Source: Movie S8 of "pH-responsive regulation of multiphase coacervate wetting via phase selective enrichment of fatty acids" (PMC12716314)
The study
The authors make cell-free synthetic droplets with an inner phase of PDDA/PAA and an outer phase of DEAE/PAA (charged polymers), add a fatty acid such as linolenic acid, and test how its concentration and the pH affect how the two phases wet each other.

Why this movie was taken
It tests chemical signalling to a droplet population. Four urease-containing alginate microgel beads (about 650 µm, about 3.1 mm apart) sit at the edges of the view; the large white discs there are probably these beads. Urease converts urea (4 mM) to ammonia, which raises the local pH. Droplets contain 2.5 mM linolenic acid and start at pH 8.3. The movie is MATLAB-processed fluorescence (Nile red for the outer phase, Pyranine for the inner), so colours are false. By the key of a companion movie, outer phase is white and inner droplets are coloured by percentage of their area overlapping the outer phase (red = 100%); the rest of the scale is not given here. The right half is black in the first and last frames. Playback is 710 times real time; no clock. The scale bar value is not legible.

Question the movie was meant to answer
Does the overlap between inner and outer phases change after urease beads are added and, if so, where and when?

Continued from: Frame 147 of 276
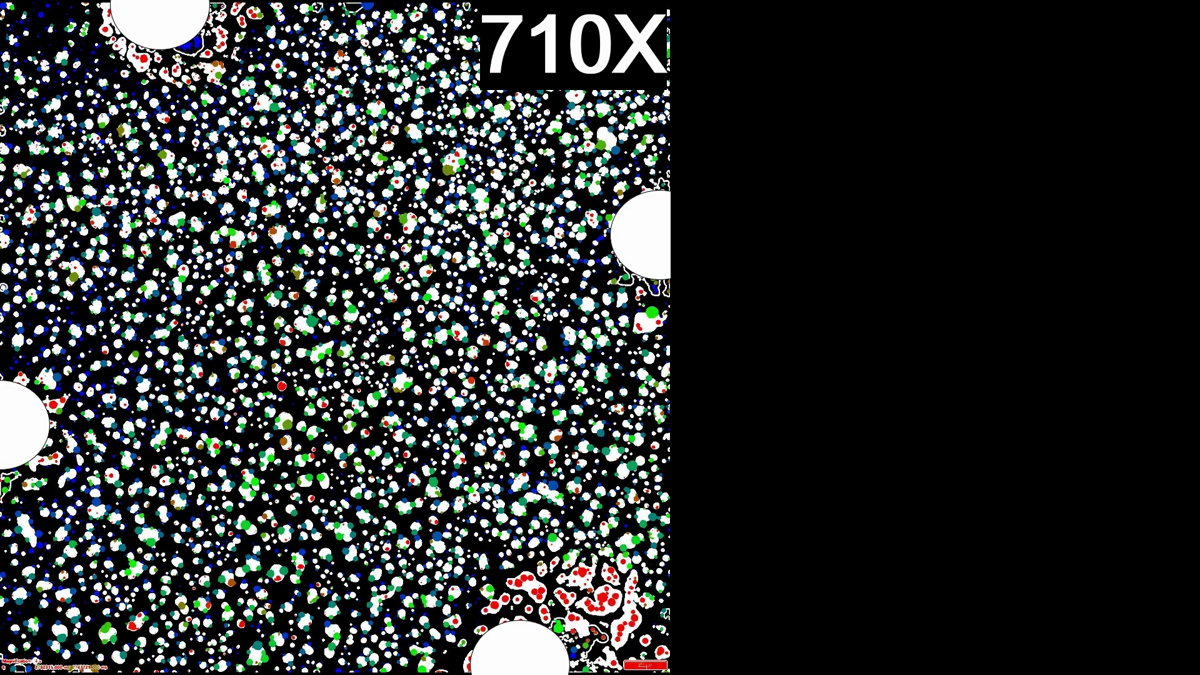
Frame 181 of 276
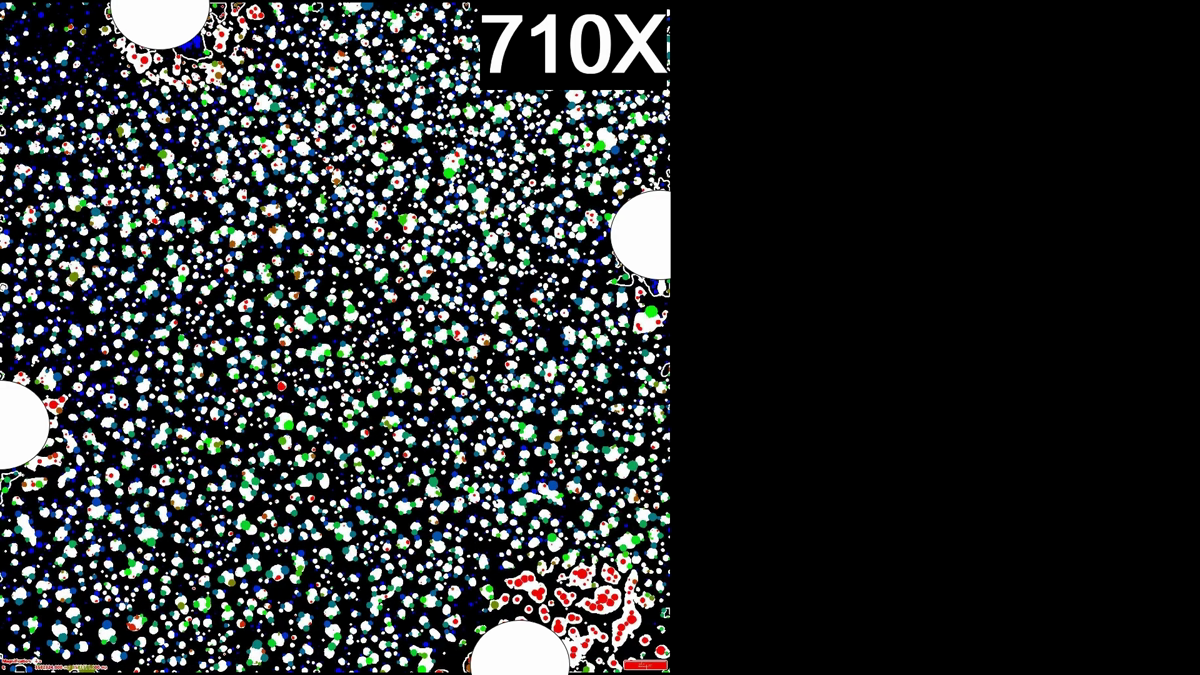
The population has almost settled: nearly all droplets now share the partly wetted state, and what remains is a slow slide toward less contact between phases. Two large cores between the top and right beads and one near the centre each lose a little more overlap, while a few lower-middle droplets that still held fully overlapped cores begin to expose them. Most neighbours barely change, and one small core near the centre stays engulfed throughout.

With no clear front left, pH has probably become fairly even and is rising slowly. Ammonia buffers near pH 9.2, urease generally works less well in alkali, and 4 mM urea may be running out; slow relaxation of viscous droplets would look similar.

Beside the bottom bead, one core at the edge of the fully overlapped patch becomes partly exposed around frame 164 and stays so, matching the droplets outside. Closer to the bead, scores flip back and forth, which further weakens the case for re-entrant wrapping.

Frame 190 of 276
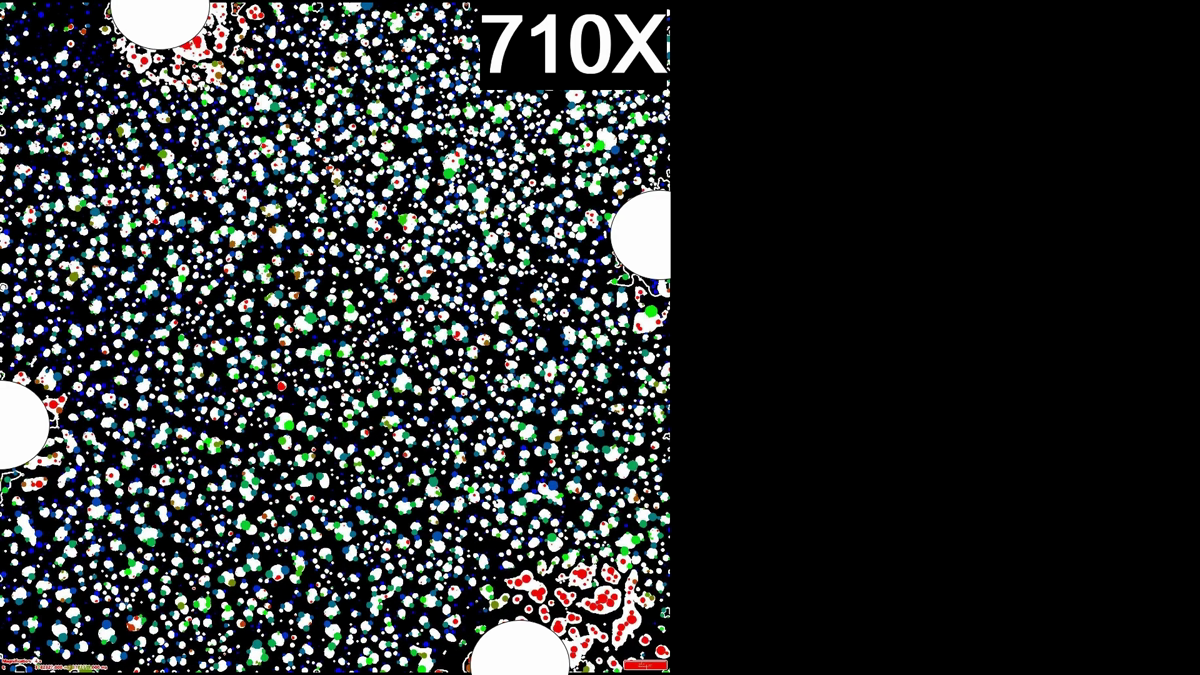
The droplet population holds its partly wetted state, with almost no rewetting over this interval. The interval is short, about 200 s, so this says little about whether the system has settled; average overlap slips by about one percentage point, the same slow rate as before. Across the interior, exposed cores keep nearly the same contact with their outer phase, and the few engulfed cores stay engulfed. Neighbouring droplets neither move nor visibly merge. The pace fits a pH that is nearly even and changing slowly, although droplets held up by their own viscosity would look the same. Nothing drifts back toward engulfment, so there is no sign that the alkaline signal is fading.

The one abrupt change is against the top bead, where a pocket of lowest-overlap inner phase becomes fully overlapped between frames 187 and 190. Its enclosing outline fills as outer phase at the same moment while droplets just outside stay put, so this is probably segmentation rather than rewetting. It makes the neighbouring ring of fully overlapped cores, which I once took to support re-entrant wrapping, equally weak evidence.

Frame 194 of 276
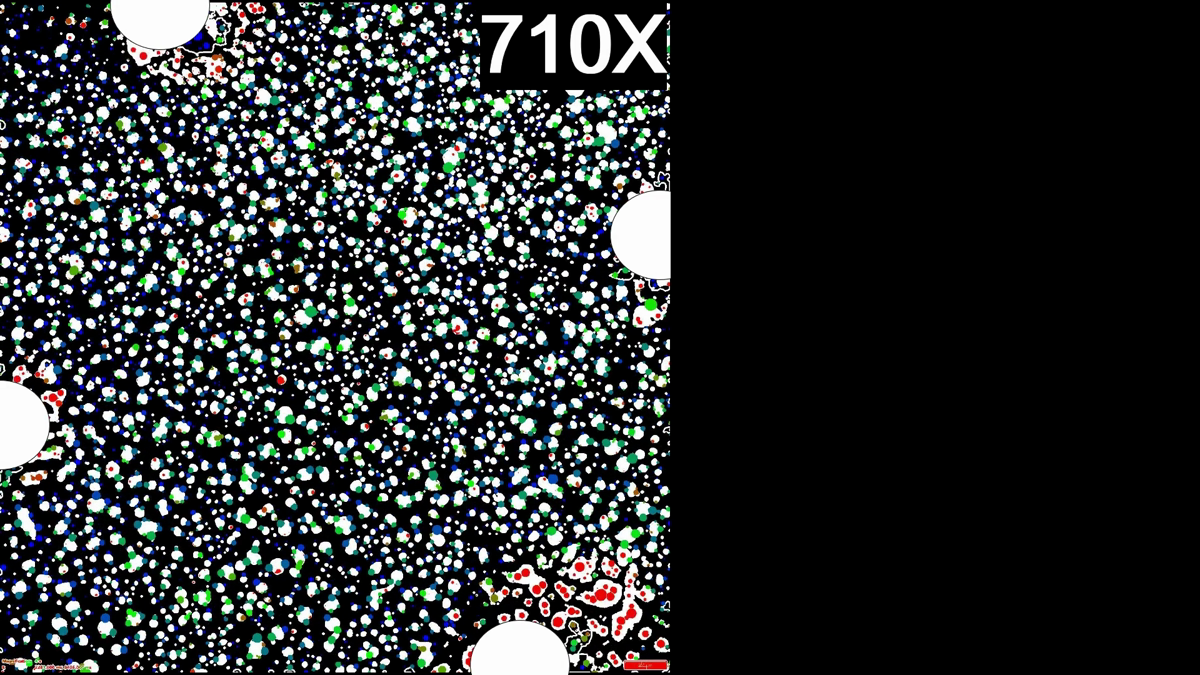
The population keeps its partly wetted state, while cores in the patch beside the bottom bead have fewer, larger, rounder shapes than before. The step at frame 194 opens a third recording: the burned-in counter restarts near zero and the whole droplet field is displaced by about 40 µm, so an unknown length of time is missing. Within the patch, clusters of fully overlapped cores have become single round ones, as liquid droplets do when they fuse inside shared outer phase. The fusion probably took place gradually during the gap, and it suggests that the patch is partly a true pool of outer phase, so I was too quick to call its overlap only a segmentation switch.

Across the same gap some interior cores lose a little overlap, including large ones between the top and right beads, and none return to engulfment. The slide toward less contact therefore went on unrecorded.

Against the top bead, the pocket reverts to lowest overlap as its outline empties, which shows that its score depends on outline filling, not on wetting. The discs do not shift with the droplets, so they are drawn masks rather than the beads themselves.

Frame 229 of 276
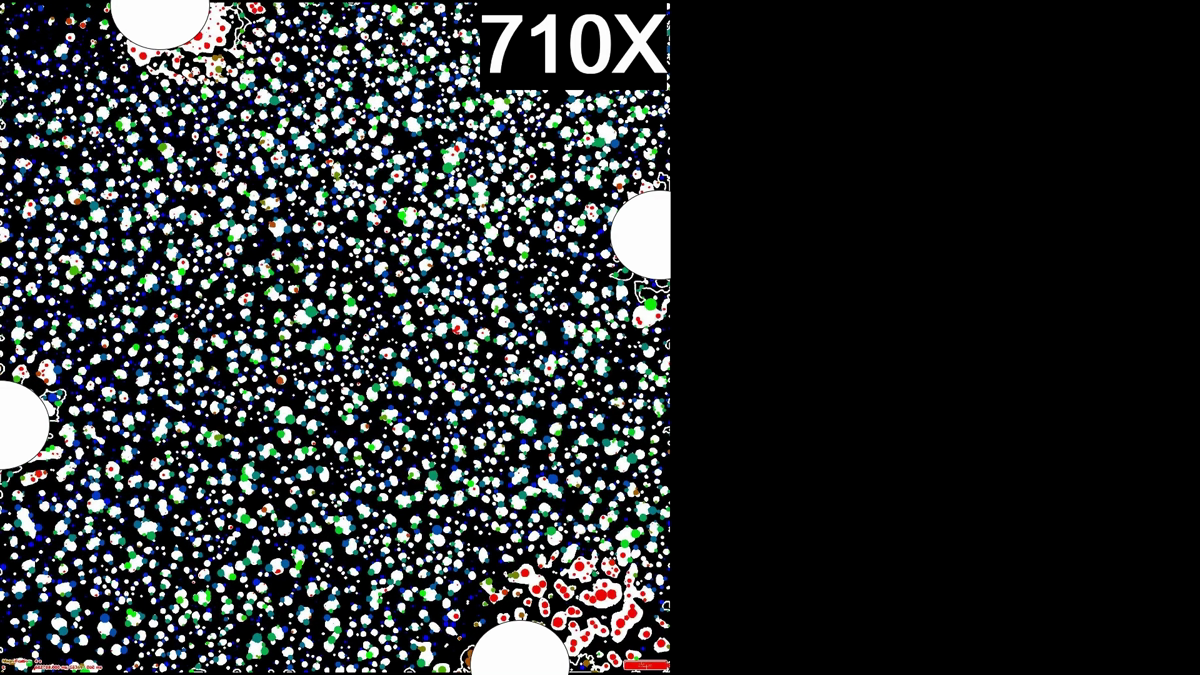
The population stays partly wetted, and the remaining change is a slow loss of contact between inner and outer phases. The small core near the centre that had stayed engulfed keeps full or nearly full overlap until about frame 211, then gradually becomes more exposed; a core just above the left bead loses overlap more strongly. A few others slide slightly lower, while most hold steady and few, if any, rewet. So the holdouts were probably delayed rather than exempt, with late pH rise or viscous relaxation letting their cores reach the surface.

Beside the bottom bead, cores go on fusing slowly. In the largest pool two neighbouring cores become one big core by about frame 211, and in the elongated pool beside it several small cores read as fewer, larger ones by frame 229. One core at the patch's outer edge becomes partly exposed. Continued fusion supports a real, fluid pool of outer phase there.

Against the left and top beads, whole pockets switch between lowest and full overlap more than once as their outlines empty and fill. Droplets cannot plausibly rewet together that way, so these flips say nothing about ammonia.

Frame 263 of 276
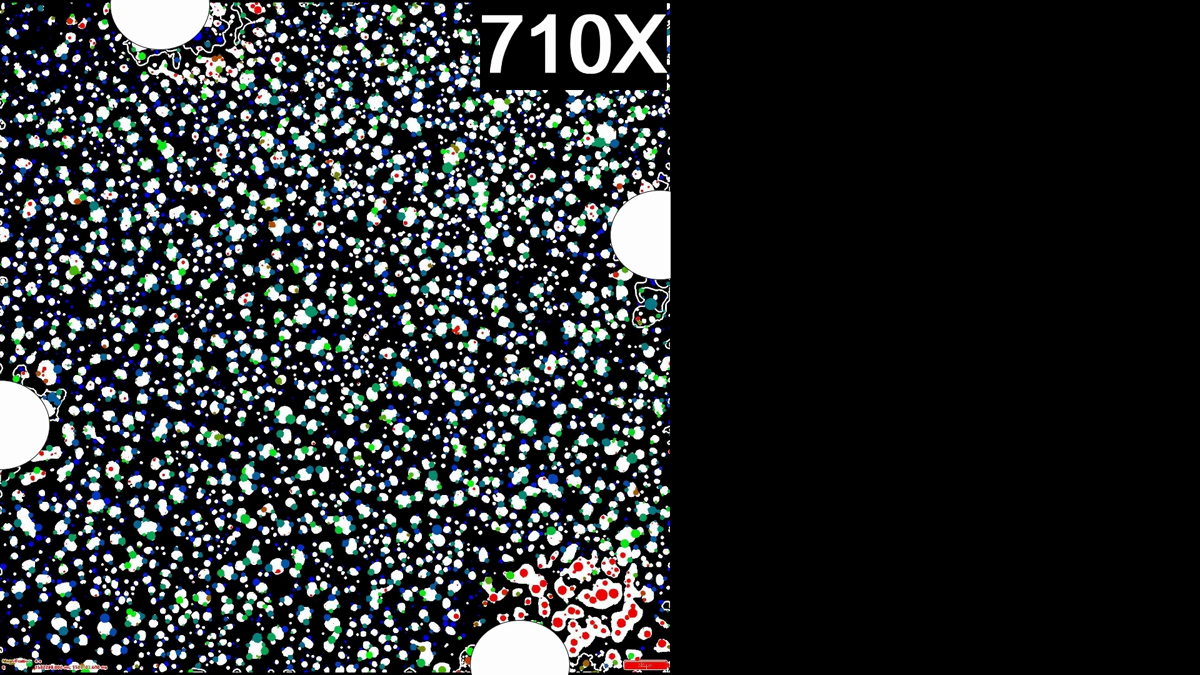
The droplet population is close to rest in its partly wetted state, and the few late cores still changing lose contact with outer phase. The small core near the centre that recently began to emerge becomes gradually more exposed, reaching clearly partial overlap by about frame 246 and slipping a little further afterwards. Most other cores hold their scores and positions, and I see no convincing return to engulfment. pH is therefore probably near a plateau, with the latest cores still relaxing slowly.

Beside the bottom bead fusion continues: a droplet that held three separate, fully overlapped cores at frame 233 holds one large round core by frame 246. Its outer phase is evidently fluid, and it keeps that fused core wrapped while droplets a little farther out stay exposed.

In a large droplet between the top and right beads, a small engulfed core drops to partial overlap in the images at frames 259 and 263. The same core had read this way briefly near frame 203 and recovered, so the drop is probably scoring noise. Pockets against the top and right beads still flip as their outlines fill and empty, which is not rewetting.

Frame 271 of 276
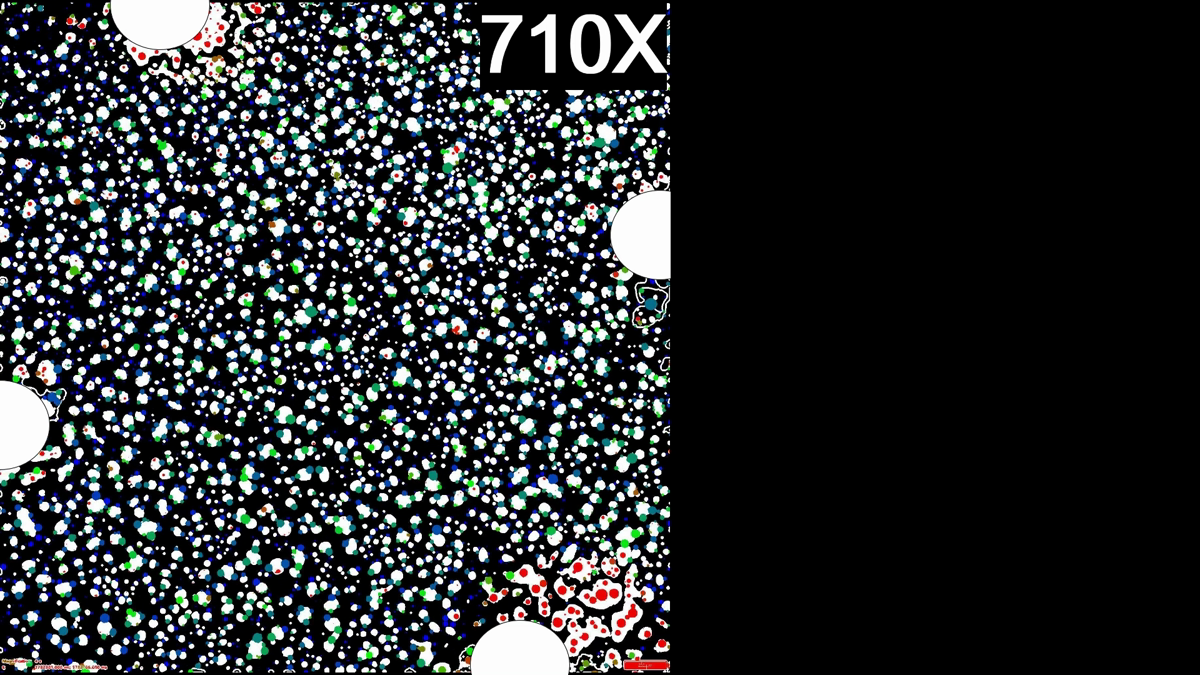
The droplet population remains at rest in its partly wetted state, with most cores keeping both their neighbours and their contact with outer phase. That is what a near-plateau in pH should produce once the interfaces are close to balance, although viscous droplets relaxing too slowly to see would look similar. The few late changes are small: an engulfed core a short way out from the left bead appears to become partly exposed only at frame 271, so it is provisional.

Between the top and right beads, the small cores I said had dropped to partial overlap at frame 263 read as fully overlapped again from about frame 267, so that drop was probably scoring noise rather than a lasting exposure.

At the same frame, pockets against the top and left beads switch together to full overlap as their outlines fill, while droplets just outside hold steady. Simultaneous switching at separate senders points to segmentation, not ammonia. The large cores beside the bottom bead persist without further obvious fusion.

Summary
These cell-free droplets behave as receivers. Urease in the beads should release ammonia, and rising pH probably shifts interfacial tensions through linolenic acid ionisation and loss of DEAE charge. A partly legible counter burned into the images shows about 100 s between most images and three joined recordings of about 5, 63 and 30 minutes, with unrecorded gaps at frames 23 and 194. At frame 1 most large droplets engulf their inner cores. By about 80 s (frame 13) low-overlap cores gather within 0.4 mm of the beads, by 180 s (frame 14) within 0.6 mm. After the first gap (frame 23) they reach well into the field. Outer phase then swells from 23% to about 31% of the field around several small, wrapped cores (frame 44) and shrinks back to about 25% by frame 79 as the cores become exposed. From frames 50 to 113 partial wetting moves inward, shrinking an off-centre refuge in the lower middle, which is nearly gone by frame 147. Some cores visibly fuse as droplets convert. Overlap then falls ever more slowly, consistent with pH near a plateau or very slow relaxation.

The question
Yes. On an even scale, average overlap in the interior falls from about 75% to 30%, first beside the beads and last in the lower middle. Frames 1 to 14 show onset, 23 and 44 the spread, 61 to 147 the loss of the wrapped refuge, and 194 and 271 the settled state. The early front advances roughly 0.2 mm per 100 s; later speed is uncertain because of the gaps, and bead addition is not shown. The movie does not prove ammonia is the cause, since no pH map or urease-free control is visible, but in a companion movie (S4) alkaline buffer alone makes these droplets dewet. Scores touching the beads are unreliable because outlines fill and empty and the drawn discs do not match the real beads.

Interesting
First, interior droplets swell and hold many wrapped cores before exposing them (frames 23–61). The companion brightfield movie of the same field (S7) shows a front of vacuolisation in the outer phase matching the early low-overlap halos, so rising pH may make the outer phase take up water and demix before it favours partial wetting. I am moderately sure; some small cores could be misread vacuoles. Brighter Pyranine is less likely, as its pKa is near 7.4 (PMC9494743). Stepping pH uniformly while imaging raw channels in three dimensions would test this.

Second, the last wrapped refuge lies off-centre (frames 61–113), toward the widest gap between neighbouring beads. In brightfield the last unvacuolated droplets, at about 8 minutes, lie in a band running toward both wide gaps, so spacing explains part of the pattern. Only the lower part persists here, so senders may also differ in output. Confidence is moderate to low. A ratiometric pH dye that stays in the water, with beads swapped between positions, would separate these.

Third, fully overlapped cores persist beside the bottom and top beads (frames 194–271) while neighbours stay exposed. Beside the bottom bead they keep fusing until at least frame 246, so a real pool of merged outer phase is likely there. Whether it reflects re-entrant wrapping at high pH is open, and segmentation still distorts the top bead, so confidence is low. Raw confocal stacks beside beads with and without active urease, plus droplets held at higher pH, would decide.

